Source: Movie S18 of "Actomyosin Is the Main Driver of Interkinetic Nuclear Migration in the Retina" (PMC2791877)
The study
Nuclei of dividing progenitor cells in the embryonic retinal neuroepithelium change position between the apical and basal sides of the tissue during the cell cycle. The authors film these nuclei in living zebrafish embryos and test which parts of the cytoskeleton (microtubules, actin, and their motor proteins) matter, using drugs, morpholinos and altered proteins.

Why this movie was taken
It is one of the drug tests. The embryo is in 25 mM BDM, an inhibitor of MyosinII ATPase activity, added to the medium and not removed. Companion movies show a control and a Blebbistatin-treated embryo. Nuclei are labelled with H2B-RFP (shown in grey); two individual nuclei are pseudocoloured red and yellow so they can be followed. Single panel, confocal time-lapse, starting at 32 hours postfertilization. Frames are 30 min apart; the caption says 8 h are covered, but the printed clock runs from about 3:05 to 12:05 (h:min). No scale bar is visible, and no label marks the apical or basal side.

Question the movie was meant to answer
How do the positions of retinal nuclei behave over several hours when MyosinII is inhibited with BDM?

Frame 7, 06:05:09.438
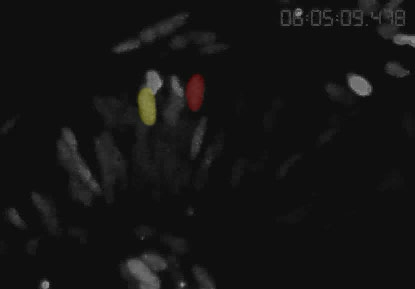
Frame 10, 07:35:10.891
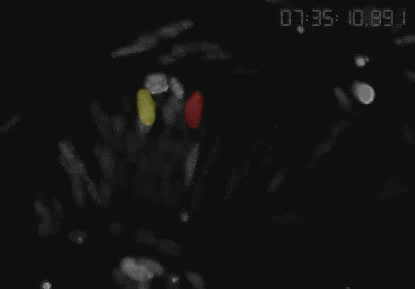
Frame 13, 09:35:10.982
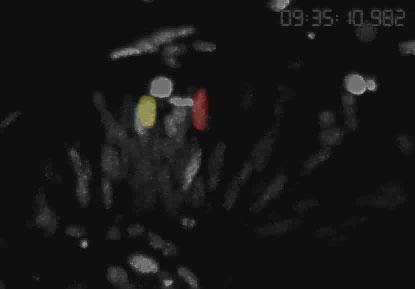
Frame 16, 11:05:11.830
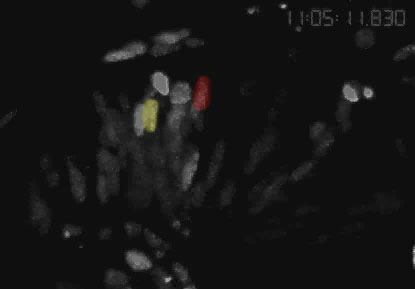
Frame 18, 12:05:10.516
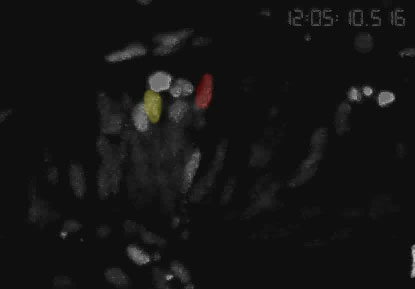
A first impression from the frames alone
One compact chromatin figure stays undivided for about six hours and repeatedly alternates between bar and disc. Seen: lumpy chromatin (frame 6) becomes compact (7), a narrow apicobasal bar (8-9), a broad disc (10-14), a flattened then narrow tilted body (15-16), and a disc again (17-18). The long dimension changes little and no sister sets separate. Known: mitosis in control zebrafish retina averages about 29 min [PMC3814721]. Inference: a metaphase plate is turning inside a cell that cannot finish division. The plate may lack cortical anchoring because BDM weakens actomyosin, or energy depletion may delay anaphase. The background asks only about nuclear position, so a mitotic arrest would be a second phenotype that could itself alter migration statistics.

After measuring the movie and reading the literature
Stuck dividing cells with slowly turning chromosome plates
In a zebrafish retina kept in the myosin-blocking drug BDM, two neighbouring cells hold their chromosomes in one plate-like body that appears edge-on and then face-on over hours, and no split was seen while it was plate-shaped, which suggests a stop before chromosome separation; why they stop was not tested.

The tests that would settle this cannot be run on these files: there is no spindle, membrane or death marker, and the Blebbistatin movie has no mitosis to compare. What follows is chromatin shape only.

Retinal progenitors divide at the apical surface, and normally fast: in control Movie S1, 2 of 2 mitoses go from condensation to anaphase in about 10 min. In the BDM movie one apical nucleus condenses near clock 5:35-6:05 and is still a single body in 12 of 12 frames to 12:05. Its long axis stays at 21-25 px in 11 of those frames while the short axis changes from about 9 to about 20 px, as for a coin turning from edge to face. It makes one clean turn and one partial tilt. From frame 13 it saturates, so only the first 3 h are a readable plate; later death is possible. A neighbour the first reader missed swings between bar and disc more often and ends multi-lobed, which could be undivided exit, late separation or death.

The second BDM movie, at 2-min steps, supports a long mitosis: 3 of 3 figures followed stay condensed for about 1 to 3.5 h and end as an unfragmented nucleus without seen separation. It does not repeat the turning plate; the figures are rosettes, one more was not followed, and crowding limits tracking. Two divisions under BDM did separate: a pair in frame 1 of the main movie and one in the activated-light-chain panel within 10 min of its start. If the main clock counts time in drug, the first speaks against a complete block.

The source paper knows the first nucleus. Figure 7A arrows it at 06:05, 09:05 and 12:05 as 'mitotic but not separated', and the text calls this blocked cytokinesis. Cytokinesis failure should leave two chromosome sets; none is seen in that cell. So its persistence is in print, while the earlier stage, the turning, the neighbour and the S19 rosettes are not in the passages I read.

Cause is untested. BDM is reported to slow anaphase in insect cells and to inhibit mitochondria where blebbistatin does not; in cultured cells raised, not lowered, cortical tension delays anaphase. Loss of cortical anchoring is conjecture, and turning may be normal behaviour made visible by the delay. This is a modest correction of stage, from five figures in two embryos.

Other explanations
1. Failed cytokinesis only (the paper's wording). For: myosin II is needed for cytokinesis; 'stalled in cytokinesis'; B's two lobes in frame 18. Against: it predicts separated chromatin sets, none seen for A in 12 of 12 frames or in the 3.5-h S19 cell. 10%. 
2. Dying, pyknotic nuclei. For: bright spheres and fragments in S19 and at the right edge of S18; A is bright, round and saturated late; B is lobed in 18. Against: flat bars of constant length first; A tilts in 15-16 and does not shrink; 3 of 3 S19 cells end as unfragmented nuclei. No death marker. 10% before frame 13; about 30% for A afterwards. 
3. Different cells passing through one spot. For: 30-min gaps. Against: A's centroid stays within about 10 px, constant length, no accumulating sisters. 5%. 
4. The turning is normal and only made visible by the delay. For: plates turn in normal neuroepithelium (established knowledge). Not testable here: control plates last a few frames. It does not compete with the arrest; about 50% for the turning itself.

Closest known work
Nearest: PMC2791877 (source; passages and Fig 7 opened): same nucleus, same 6 h, 'mitotic but not separated'. What is left as new: the stage (before anaphase, not cytokinesis), the turning, a second cell, and long undivided condensation in S19. 
PMC1847834 (opened at passages): BDM stops or slows anaphase chromosome movement in insect cells; the myosin enhancer Calyculin A in prometaphase gives rotating chromosomes and no anaphase for up to 3 h. Similar picture, opposite drug action, no plate forms. 
PMC3814721 (opened at passages): stil-deficient zebrafish retina, prometaphase delay (at least 66 against 30 min). Same tissue, different cause. 
PMC6395754 (opened at passages): raised, not lowered, cortical tension delays anaphase; speaks against simple cortical weakening as cause. 
PMC4760411 (opened at passages): BDM but not blebbistatin inhibits mitochondrial respiration. 
PMC13258745 and PMC2727499 (abstracts only): myosin-dependent chromosome capture in prometaphase; cap-g mitotic defects in zebrafish retina.

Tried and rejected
Drift: about 20 px of slow drift, cannot make bar/disc changes. Gain step and saturation: real from frame 13, but the bar-to-disc change 9 to 10 precedes it. Integrated intensity as a conservation test: not usable (overlays, saturation, unknown projection). Segmentation of A fails in frames 6 and 14 and of B in 9 and 13-18 (merging). Rescue by MRLC2-DD: rejected, one division within minutes of the start and a crowded field. Blebbistatin as second drug: no mitoses. Apical movement of A's precursor in frames 1-6: suggested by eye, not measured, not claimed. Searches for BDM with metaphase arrest and plate turning gave no direct match; older subscription papers were not reachable.

